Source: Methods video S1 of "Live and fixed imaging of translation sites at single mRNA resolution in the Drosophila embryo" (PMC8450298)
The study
A methods paper on imaging translation in fixed and living Drosophila embryos. A SunTag peptide array is placed at the start of the coding sequence of hunchback (hb); a single-chain antibody fused to mNeonGreen (scFv-mNG) binds the SunTag peptides as ribosomes make them, so an mRNA being translated appears as a bright spot.

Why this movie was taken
It is the example of live imaging across the expression domain. Embryos carry one zygotic copy of SunTag-hb; mothers supplied scFv-mNG and Histone-RFP. Magenta is Histone-RFP (nuclei); gray is scFv-mNG. Unbound scFv-mNG localises to nuclei, and released SunTag proteins also bind it, adding background. mRNAs are not labelled. The top panel appears to be the merge and the bottom panel scFv-mNG alone. Anterior is left. Each frame is a maximum projection, 46 s apart; the clock (min:sec) runs from 00:00 to 80:30, covering nuclear cycles 11-14. No scale bar is visible; the acquired field was roughly 180 µm long.

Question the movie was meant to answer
Where and when are SunTag-hb translation sites present along the imaged region, and does their number, brightness or distribution change over time?

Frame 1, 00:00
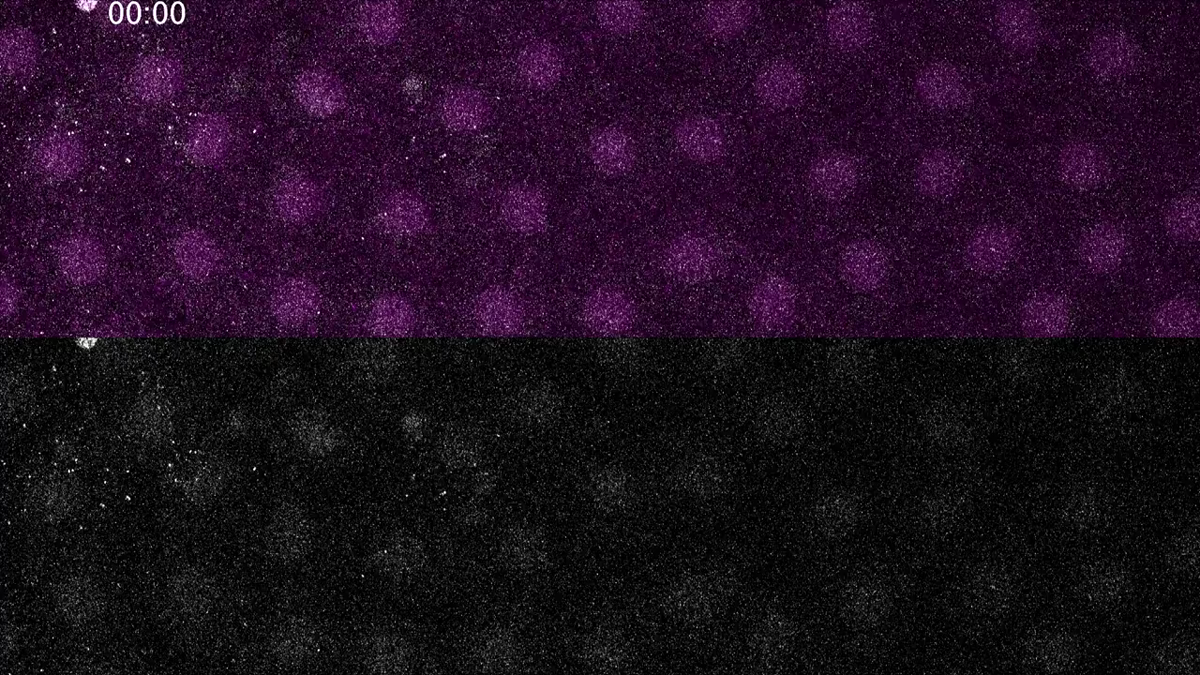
The embryo is a syncytium: its nuclei divide almost in step in a shared cytoplasm, without membranes separating them. In other work, the Bicoid gradient, highest at the anterior, switches on zygotic hb there, and Hunchback protein then helps to pattern the body axis. Here the nuclei transcribe one SunTag-hb copy and the exported mRNAs recruit ribosomes. Because the SunTag array lies at the start of the coding sequence, each ribosome displays its peptides early and carries them until it terminates, so a polysome gathers many scFv-mNG molecules into one spot. The experiment asks where and when such polysomes form. Untranslated mRNAs stay invisible, so a lack of spots could mean no mRNA or no translation.

The nuclei are in interphase, with rounded, diffuse Histone-RFP, and their wide spacing fits nuclear cycle 11. Translation has apparently already begun: small bright scFv-mNG spots lie around and between the anteriormost nuclei, thin out toward the middle and are almost absent posteriorly. Unbound scFv-mNG faintly fills nuclei along the whole region, so the probe is present posteriorly too and its absence cannot explain the lack of spots there. The much larger bright body at the anterior edge is probably an aggregate, not a single polysome.

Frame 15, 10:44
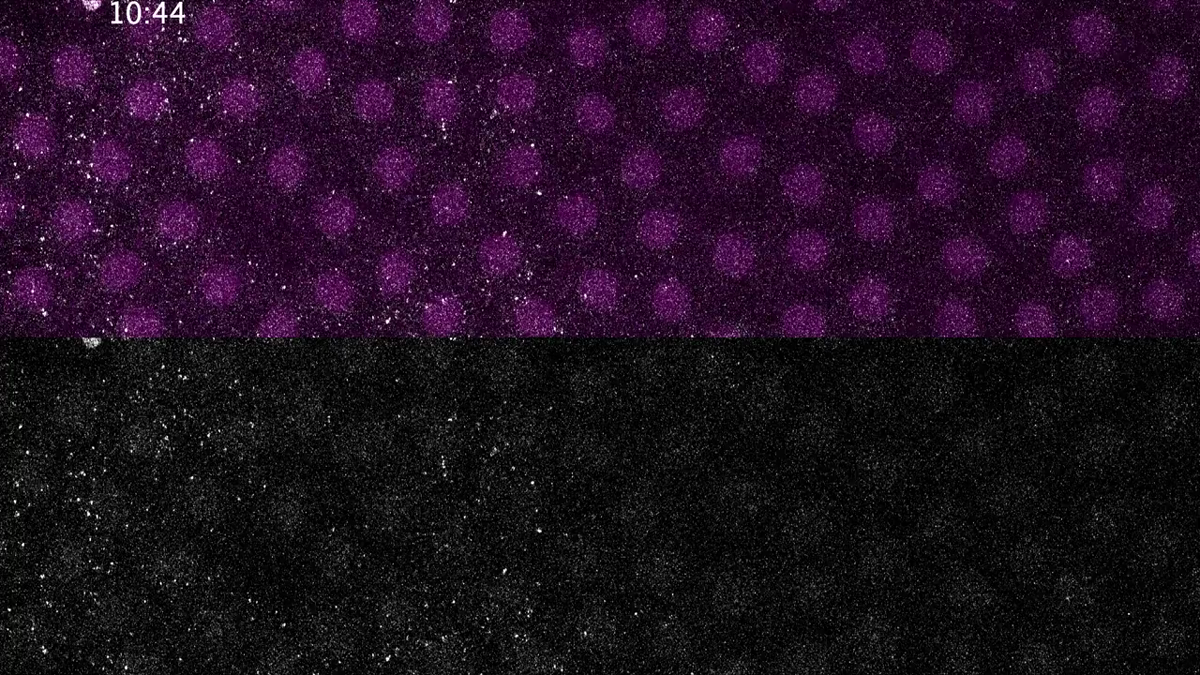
The nuclei complete a division, apparently from cycle 11 into 12, while hb translation continues and grows. Their chromatin is condensed by 03:04, posterior sister sets begin to part at 04:36 while anterior nuclei are still condensed, and all have separated by 05:22, so a mitotic wave crosses this region within about a minute. Rounded interphase nuclei, closer together than before, are back by 10:44. The nuclear scFv-mNG haze outlasts condensation, still showing at 03:04, and is almost gone by 06:08, as expected when nuclei lose their import barrier; it then returns faintly. Its weaker return could reflect probe shared among more nuclei, capture by SunTag protein, or bleaching.

Translation spots increase slightly up to 04:36 and persist through chromosome separation. In other work, mitosis aborts transcription in these embryos, so the polysomes seen then were probably on mRNAs exported during the previous interphase. By 10:44 spots are far more numerous and fill the anterior to just short of mid-field, with few beyond. New cycle 12 mRNA may contribute, as may older mRNAs loading ribosomes. Posterior nuclei divided too, so the boundary reflects regional hb expression rather than cell-cycle state.

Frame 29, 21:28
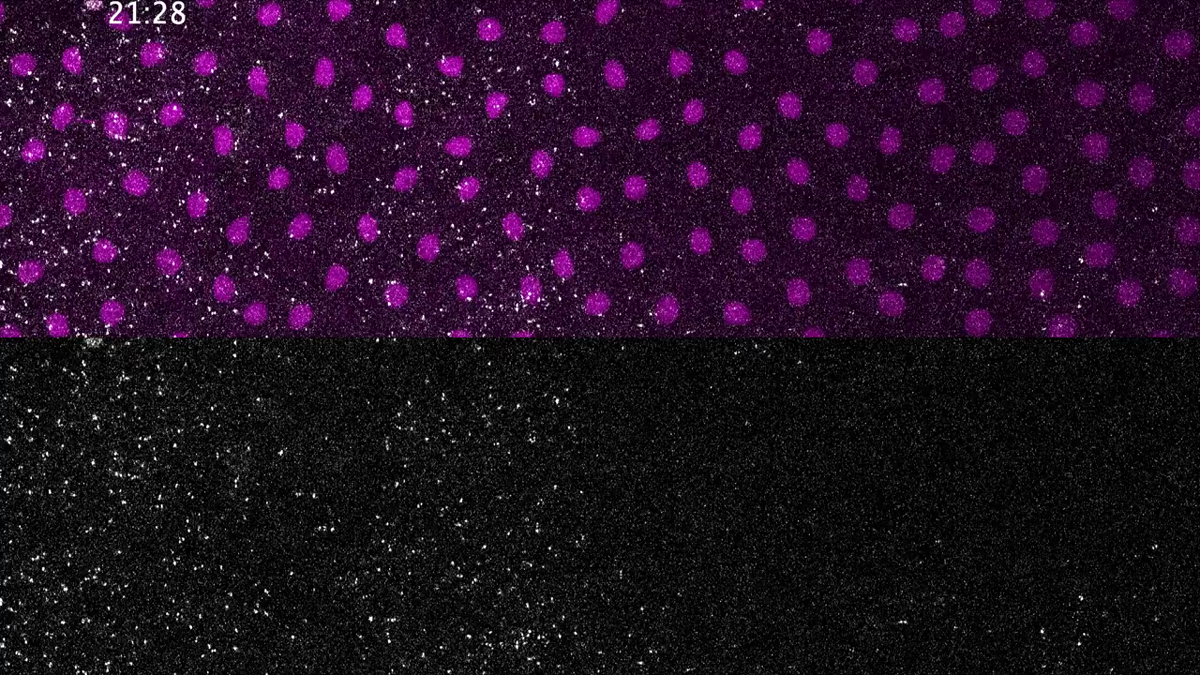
The cycle 12 nuclei fuel a burst of hb translation, then divide into cycle 13. During interphase, anterior spots become more numerous and many brighten, until they crowd the cytoplasm around nuclei at 14:34-16:06. New mRNA exported from each nucleus probably drives the rise, though more ribosomes per mRNA, or clustered mRNAs, could explain the brighter spots. Nuclear scFv-mNG also strengthens before division, so its earlier faintness partly reflected incomplete re-import.

Mitosis starts in the posterior nuclei, whose chromatin condenses first at 16:06 and separates first at 19:10. A second front runs in from one anterior corner: nuclei there condense ahead of those nearer mid-field at 16:52 and have separated by 19:56, when a patch between the fronts still holds unseparated chromosomes. In other work, these divisions also travel as waves, usually from the embryo poles (PMC6221364). By 21:28 small, compact daughter nuclei have formed, with posterior ones already swelling and paler, but scFv-mNG has not visibly refilled them.

Polysomes remain abundant at metaphase, then appear modestly sparser by 21:28, as expected if existing mRNAs decay or stop being translated while transcription is halted. The boundary stays near mid-field throughout; only scattered spots lie beyond it.

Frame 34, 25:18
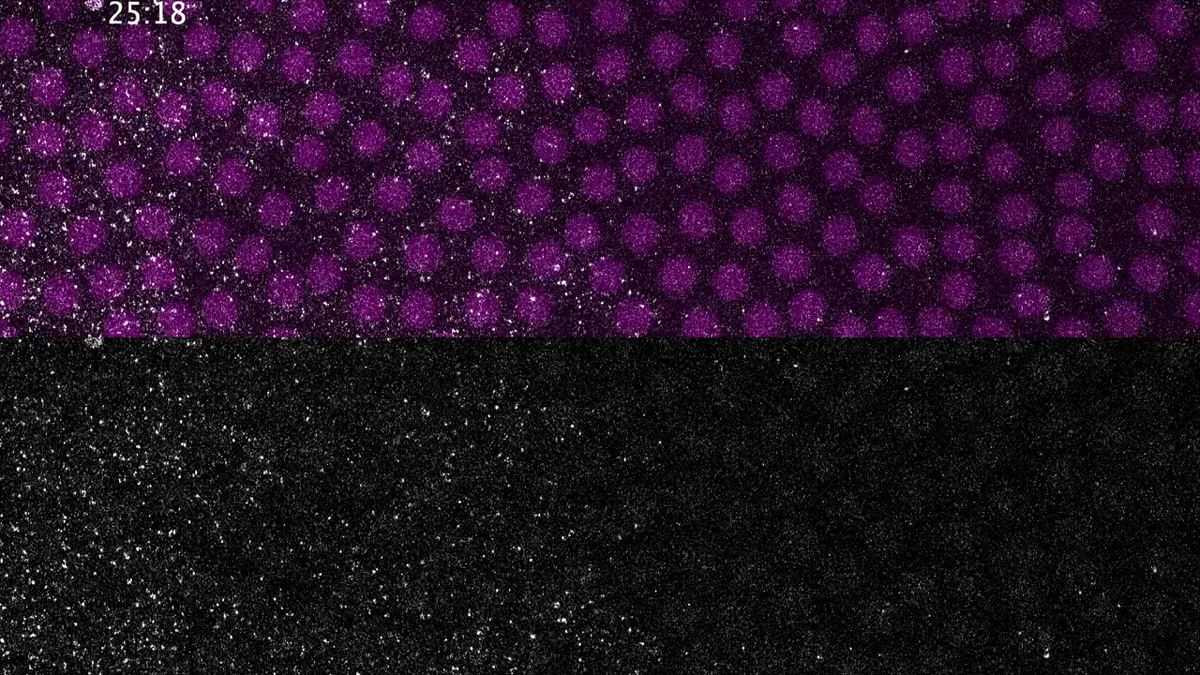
The daughter nuclei re-enter interphase as cycle 13, and the anterior half starts a new wave of hb translation. Their chromatin decondenses and the nuclei swell into large, pale discs. They also sit closer together with no further division, probably because flows draw them back after mitosis. scFv-mNG faintly refills the posterior nuclei by 24:32-25:18, so import has resumed. Anterior nuclei stand out less, perhaps because SunTag protein there holds probe in the cytoplasm.

The bright polysomes left from cycle 12 keep thinning and dimming until about 23:00-23:46. Many small, mostly dimmer spots then appear, densest anteriorly and around nuclei by 25:18. A few minutes' lag fits the time needed to transcribe, export and load new mRNAs, whose polysomes would at first carry few ribosomes. Older mRNAs resuming translation, or single released SunTag proteins, could also contribute. The boundary holds near mid-field, so the renewed wave respects the same domain.

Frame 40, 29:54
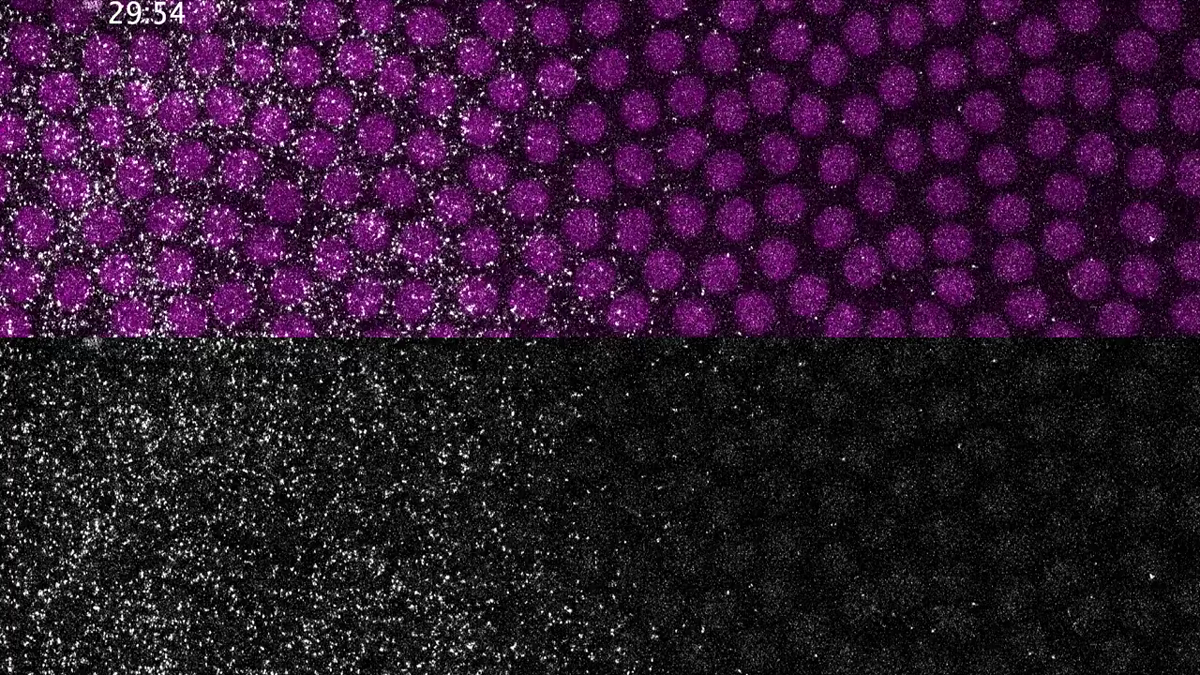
The anterior half ramps up hb translation through cycle 13 interphase. Translation spots multiply and brighten steadily from 25:18 to 29:54, while the nuclei remain decondensed and swell slightly. Single released SunTag proteins should not grow brighter, so this weakens them as the main source of the new spots. More likely, nuclei keep exporting mRNA while each message fills with ribosomes, which probably takes minutes for such a long coding sequence. Neighbouring mRNAs merging into one spot could add to the brightness.

The spots were densest in the anteriormost cytoplasm, but the sparser zone behind it now fills in nearly to mid-field. Translation then falls off over a few nuclear rows, making the boundary more distinct without moving it. Such a step fits a switch-like hb response to Bicoid.

Posterior nuclei stand out by their faint scFv-mNG fill, whereas anterior nuclei barely do. The bright cytoplasm probably hides them, because signal over anterior nuclei rises about as much as in posterior ones, although polysomes above or below the nuclei may add to it. Abundant SunTag peptides may also hold some probe in the cytoplasm; if free probe becomes limiting, spot brightness would underestimate ribosome number there.

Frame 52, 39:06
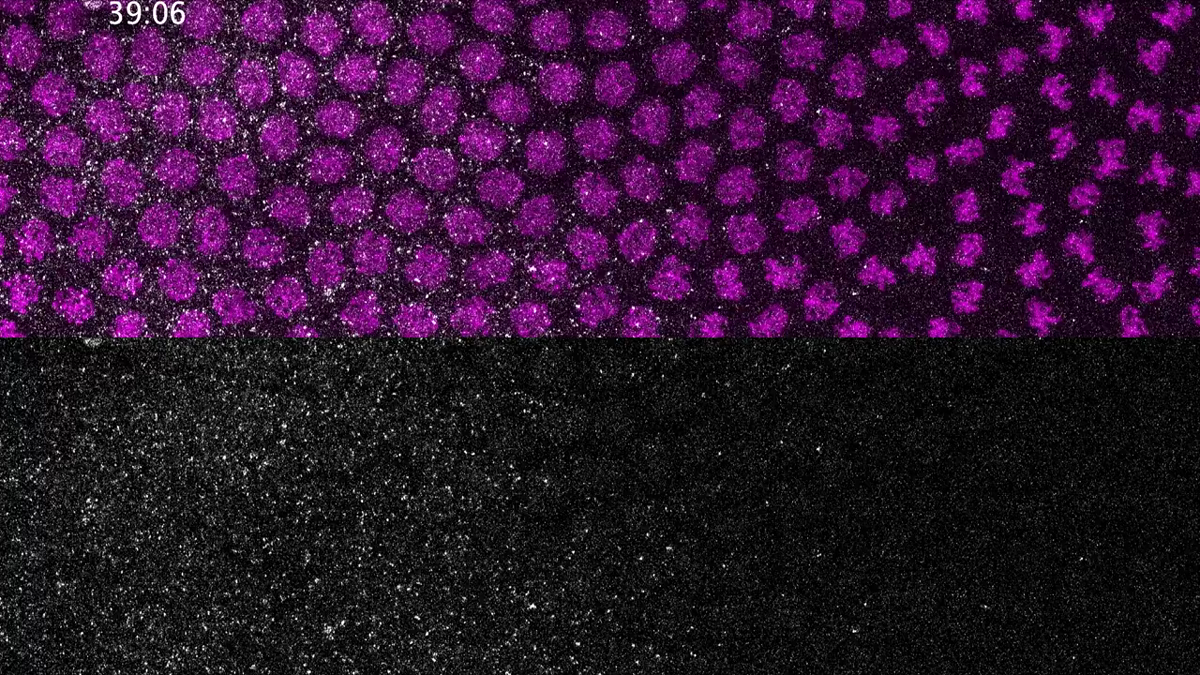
The anterior half reaches its cycle 13 peak of visible hb translation around 30:40-31:26, then loses it while its nuclei are still in interphase. Bright spots fall to about half by 36:02, before any chromatin condenses, so visible mitosis cannot have started this decline. In cycle 12, by contrast, bright polysomes lasted into metaphase. Posterior nuclei keep their scFv-mNG fill throughout the dimming, which argues against bleaching alone.

A fine-grained haze is left, probably dim polysomes and finished SunTag protein, but it holds its level rather than growing as the spots fade. Signal over anterior nuclei does not drop either. So although finished protein may compete for probe, there is no clear sign that it increasingly starves polysomes during the decline; reduced ribosome loading or mRNA loss explains it at least as well. In other work, an hb reporter stopped transcribing about 12.5 min into cycle 13 (PMC6221364), which would come soon after this peak.

Mitosis then begins posteriorly at 37:34, where nuclei lose their scFv-mNG fill as chromatin condenses. By 39:06 those nuclei hold compact, irregular chromosome masses, while mid-field nuclei remain rounded. Some nuclei at the anterior edge also look condensed, suggesting a second wave from that end. Sparse brighter spots still extend to mid-field, so the boundary holds.

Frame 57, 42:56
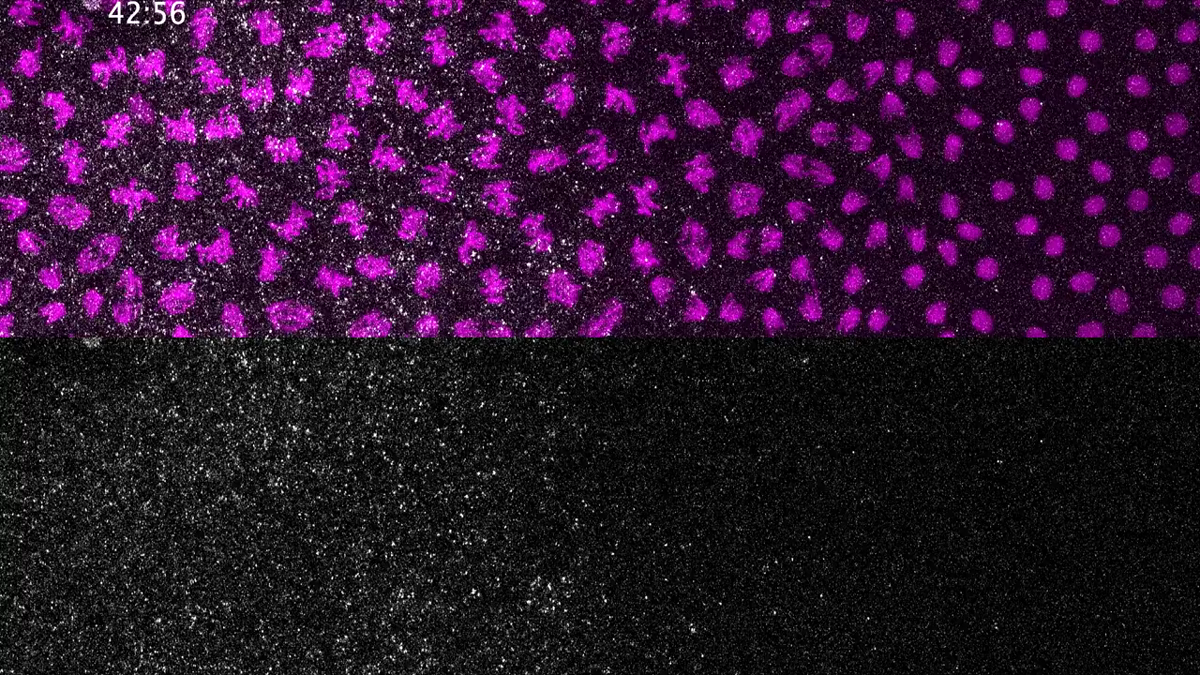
The embryo carries its cycle 13 nuclei through division in two converging mitotic waves. At the posterior edge, sister chromosomes start separating by 40:38, and rounded daughter nuclei are present by 42:56. The anaphase front has then travelled almost to mid-field, while most anterior nuclei still hold condensed, unseparated chromosomes. Stretched and paired chromatin in one anterior corner confirms the suspected second wave. In other work, Cdk1 activity spreading through the shared cytoplasm sets such timing.

The hb domain ignores these waves: nuclei just either side of the scFv-mNG boundary are at similar mitotic stages, yet only the anterior cytoplasm is rich in signal. There, a dense, fine-grained haze persists, probably mixing released SunTag protein with dim polysomes. Some of the brightest spots now lie near the boundary, as expected if less finished protein competes for probe there, although locally heavier translation or clustered mRNAs could also explain them. No burst of new translation accompanies this division.

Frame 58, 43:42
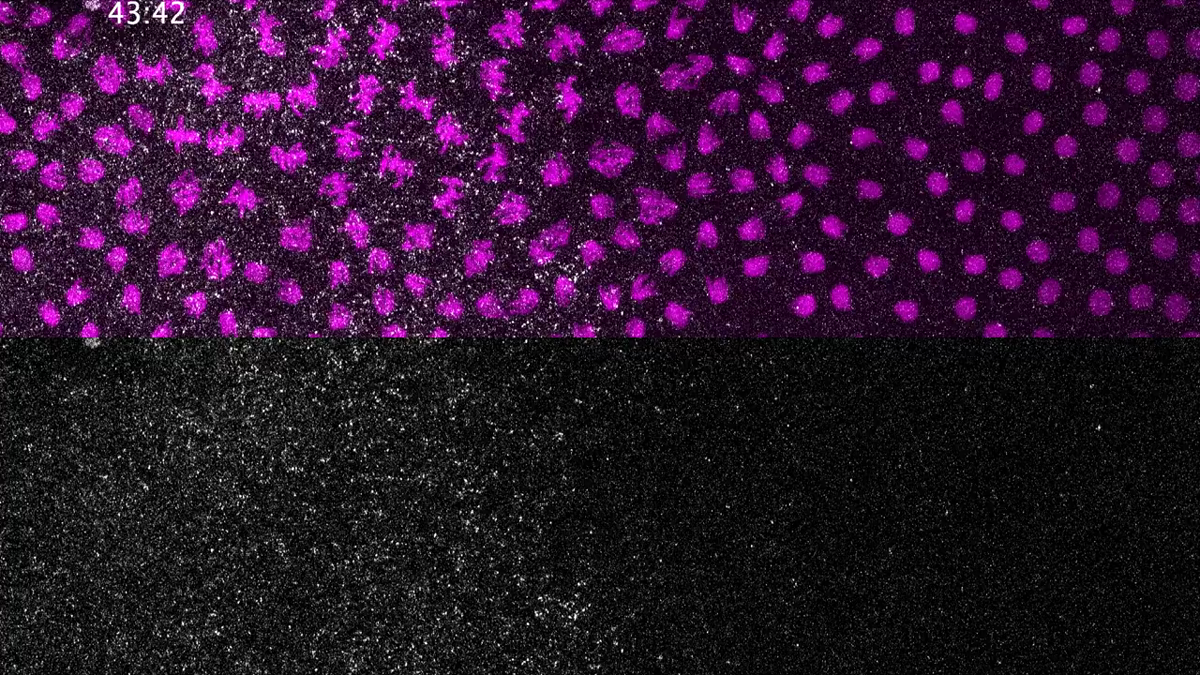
The syncytium has nearly finished the cycle 13 division as its two anaphase waves close in on each other. Along one side of the anterior half the fronts have met, leaving separating or separated sister chromosome sets. On the other side, a shrinking patch of nuclei still holds condensed, unseparated chromosomes. Many nuclei go from condensed to separating or separated chromosomes within this 46 s interval, as expected if APC/C activation releases sister cohesion abruptly once each nucleus is ready. Recovery is slower: daughters at the posterior edge, which divided first, are only now swelling and turning paler, with no visible scFv-mNG refilling.

Anterior scFv-mNG keeps its grain and its edge near mid-field, around metaphase and separated nuclei alike, so anaphase itself neither visibly clears nor triggers translation spots. The cluster of bright spots near the boundary persists, which suggests lasting polysomes rather than a momentary fluctuation, though tight clusters of finished SunTag protein could look similar.

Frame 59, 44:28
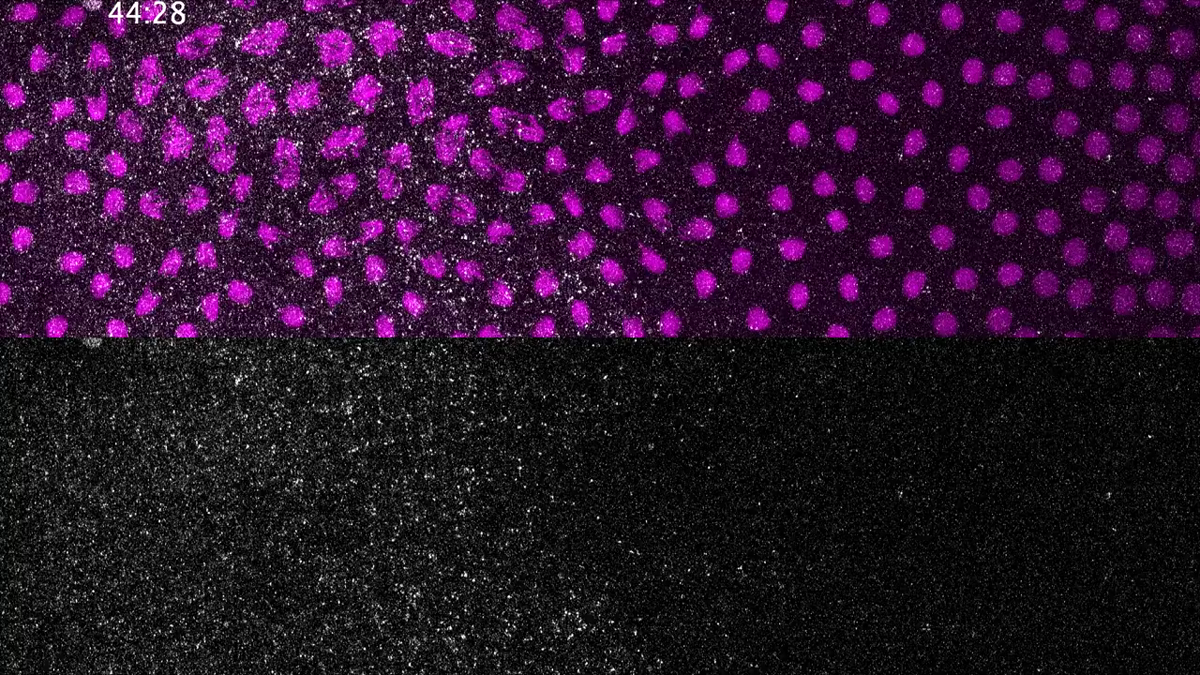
The last unseparated nuclei enter anaphase, so the two mitotic waves have now met and the whole region is committed to cycle 14. The condensed, ragged plates that remained in the anterior patch at 43:42 have become elongated or hollow figures, with sister sets parting around a cleared centre. Many neighbouring daughters trail pointed tails of chromatin, as expected when spindles pull centromeres first and the chromosome arms lag behind. Toward the posterior, daughters are progressively rounder, larger and paler, so position there still records time since anaphase. None has visibly refilled with scFv-mNG, suggesting that nuclear import has not yet recovered appreciably.

The separating nuclei also push the layer: daughters throughout the posterior half move roughly 5-7 µm posteriorly within this 46 s interval. Spindle elongation in the late-dividing nuclei probably supplies the force.

Visible hb translation does not change clearly. The anterior haze, its edge near mid-field and the bright spots near that edge persist while chromosomes separate, so this signal probably comes from older polysomes and released SunTag protein rather than new transcription.

